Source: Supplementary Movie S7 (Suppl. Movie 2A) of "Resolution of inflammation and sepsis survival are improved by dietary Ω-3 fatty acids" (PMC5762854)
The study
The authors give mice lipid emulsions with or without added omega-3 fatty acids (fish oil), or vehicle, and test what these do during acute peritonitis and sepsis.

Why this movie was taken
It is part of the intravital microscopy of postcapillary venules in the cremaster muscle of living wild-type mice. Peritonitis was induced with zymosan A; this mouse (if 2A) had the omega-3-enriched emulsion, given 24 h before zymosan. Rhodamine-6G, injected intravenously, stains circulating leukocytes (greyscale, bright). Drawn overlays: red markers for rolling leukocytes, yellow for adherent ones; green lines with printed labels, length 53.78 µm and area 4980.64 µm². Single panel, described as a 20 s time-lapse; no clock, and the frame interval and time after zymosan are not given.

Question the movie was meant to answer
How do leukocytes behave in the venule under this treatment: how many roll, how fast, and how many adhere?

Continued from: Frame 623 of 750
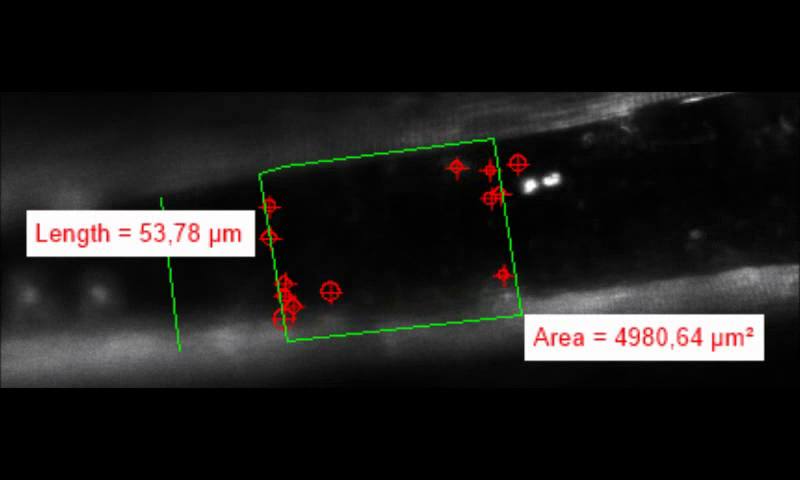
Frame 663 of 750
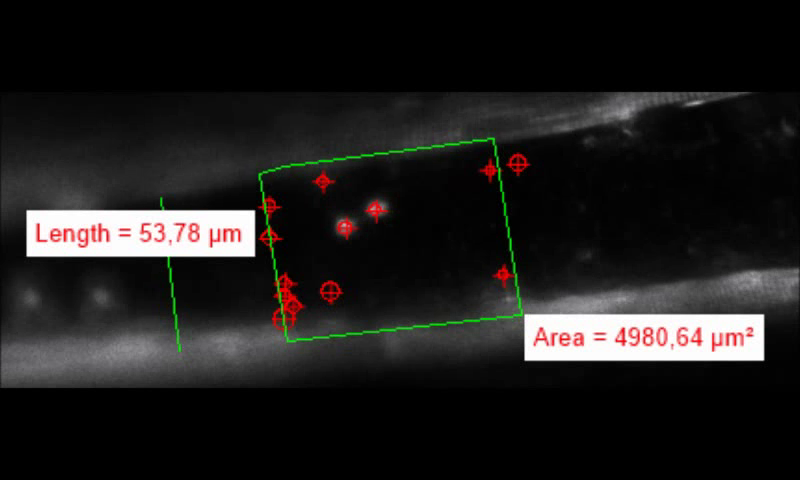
The two probable neutrophils enter the segment in another burst of loose rolling, averaging about 45–50 µm/s. Midway both surge together, about 20 µm in little more than a tenth of a second. The follower leaves a streak and briefly draws alongside the leader, then drops behind again, assuming the paths did not cross. The faint cell nearer the lower wall keeps to about 35 µm/s during that surge, so a local failure of selectin bonds explains it better than venule-wide flow.

Just before, the leukocyte ahead of them, nearer the opposite wall, makes a leap of its own: about 27 µm at some 200 µm/s, while the pair still creeps at about 30. These separate jumps fit each contact failing at its own moment.

The pair ends about 12 µm apart and rolling at only 20–30 µm/s, so close contact was again transient; a long tether between them remains possible. The two downstream cells hold position, and no roller arrests.

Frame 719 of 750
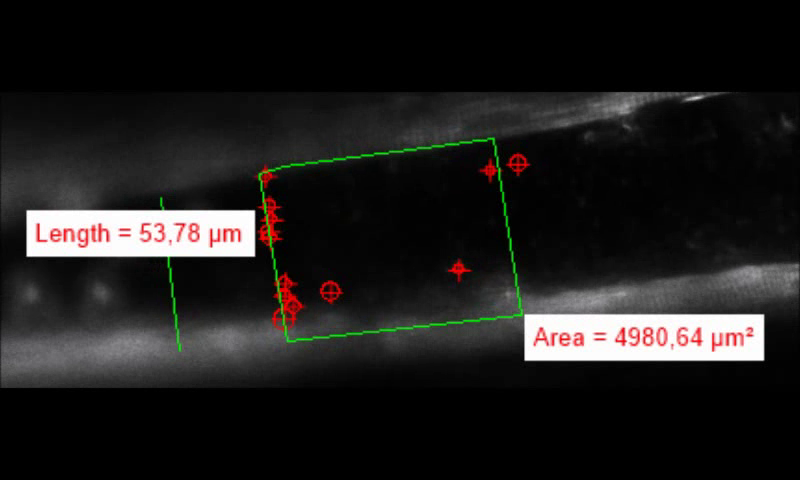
The two probable neutrophils cross the rest of the segment and leave without arresting, and their separation widens, further weakening a stable tether between them. The leader quickens from about 30 to about 70 µm/s, probably losing load-bearing selectin bonds, while the follower holds near 20 µm/s. The gap grows from about 12 to at least 25 µm. The follower later speeds up to about 45 µm/s alone, then dims at the exit, where defocus and the label hide what it does next.

The faint leukocyte nearer the lower wall enters the segment meanwhile, after rolling the whole way down from upstream, and is followed mainly by its marker at about 20–25 µm/s. Its steadier pace suggests that the neutrophils' speed changes here reflect their own bonds rather than venule-wide flow.

Finished markers now line the exit edge, and none marks adhesion. The two uncounted downstream cells remain in place, so the rollers seen here interact repeatedly without visible conversion to firm arrest, though this cannot establish a treatment effect.

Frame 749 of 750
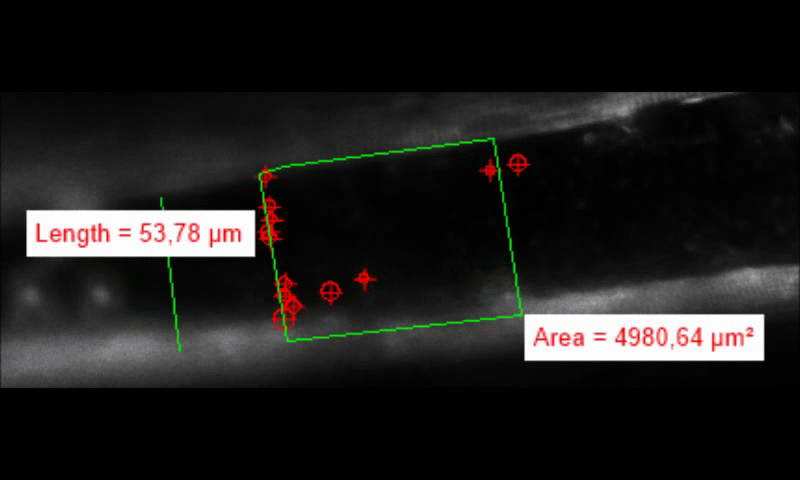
The last tracked leukocyte loses its hold and partly regains it, still without arresting. Near the lower wall of the segment, its marker slows from about 17 to 12 µm/s, leaps some 14 µm at roughly 100 µm/s, then slows again to near 32. This fits a few load-bearing selectin bonds failing together and then re-forming. The cell is barely visible beside its marker, so uneven manual tracking could contribute. No other roller is in the segment to compare it with, so a brief change in flow cannot be excluded either.

No new leukocyte clearly enters. A stationary rolling marker inside the segment covers no visible cell: it was left where the first marked cell was scored, so it is not evidence of arrest. The two downstream leukocytes have now held for about 20 s, supporting integrin-mediated adhesion, though slow crawling could still be missed. Whether omega-3 limits arrest requires comparison with vehicle venules.

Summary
In inflamed venules, endothelial selectins slow leukocytes through short-lived bonds, and chemokine-activated integrins can then stop them (known from other work). In this cremaster venule, rhodamine-6G-stained leukocytes did the first step repeatedly, with no clear conversion to arrest. A title card fills the first 149 frames and names the omega-3-enriched emulsion; the remaining 600 frames span the stated 20 s, and times count from frame 151.

From 0 to 3.5 s, leukocytes rolled along the wall at roughly 10–35 µm/s, in uneven steps that suggest bonds loading and failing. At 4 s the slowest surged to about 100 µm/s, then rebound by 5 s. A looser cell crossed the segment at about 65 µm/s by 7.7 s and then vanished, probably released. At 9 s a fast cell was apparently captured, crept for 0.9 s, was swept away at about 1 mm/s, and was probably caught again farther downstream. From 12 to 18.5 s, two probable neutrophils rolled, touched, parted and left. Two leukocytes downstream of the segment held position throughout, about 20 s, consistent with integrin-mediated adhesion.

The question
The movie answers this for one venule. Nine leukocytes were tracked across the segment and a tenth was midway at the end; some were too faint to confirm at every step. Average crossing speeds ran from about 22 to 55 µm/s (median about 34), with slow stretches and surges above 100. No cell inside the segment arrested or carried an adherence marker. Two cells outside it stayed put, but 20 s is shorter than the 30 s used elsewhere to score adhesion (PMC3919751).

The companion movie, titled vehicle, has a segment of similar area and the same duration. It shows a similar number of rollers, about eight, but slower, about 6–19 µm/s, and two cells marked adherent that stay throughout. Faster rolling and fewer arrests in the segment are what weaker endothelial activation would give. With one venule each and no measured shear, the pair illustrates an omega-3 effect but cannot establish it; a faster-flowing venule could also speed rolling.

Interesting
1. Two neighbouring probable neutrophils surged together twice (frames 619–623 and 641–645) while other rollers kept their pace. A selectin-poor patch, local flow or a brief L-selectin–PSGL-1 tether could explain this. The shared surges are clear, their cause uncertain. Map P-selectin along the wall, track flow with beads, and block L-selectin.

2. One leukocyte went from free flow to rolling and back, and probably to the wall again, within about 1.5 s (frames 421–463). Its release left streaks of about 90–100 µm per image, so this is true detachment rather than defocus; that the blurred cell downstream is the same one is likely but not certain. Capture with too few bonds to sustain rolling would explain it. Faster imaging, with graded P-selectin or PSGL-1 blockade, would show whether capture or bond maintenance is limiting.

3. The only two arrested cells sit about 25 µm apart on the same side while others roll past. This could mark a local site rich in chemokine or ICAM-1, or be chance. Confidence in holding is good, in a hotspot low. Record for minutes, stain ICAM-1 and chemokines, and block LFA-1 or Mac-1.

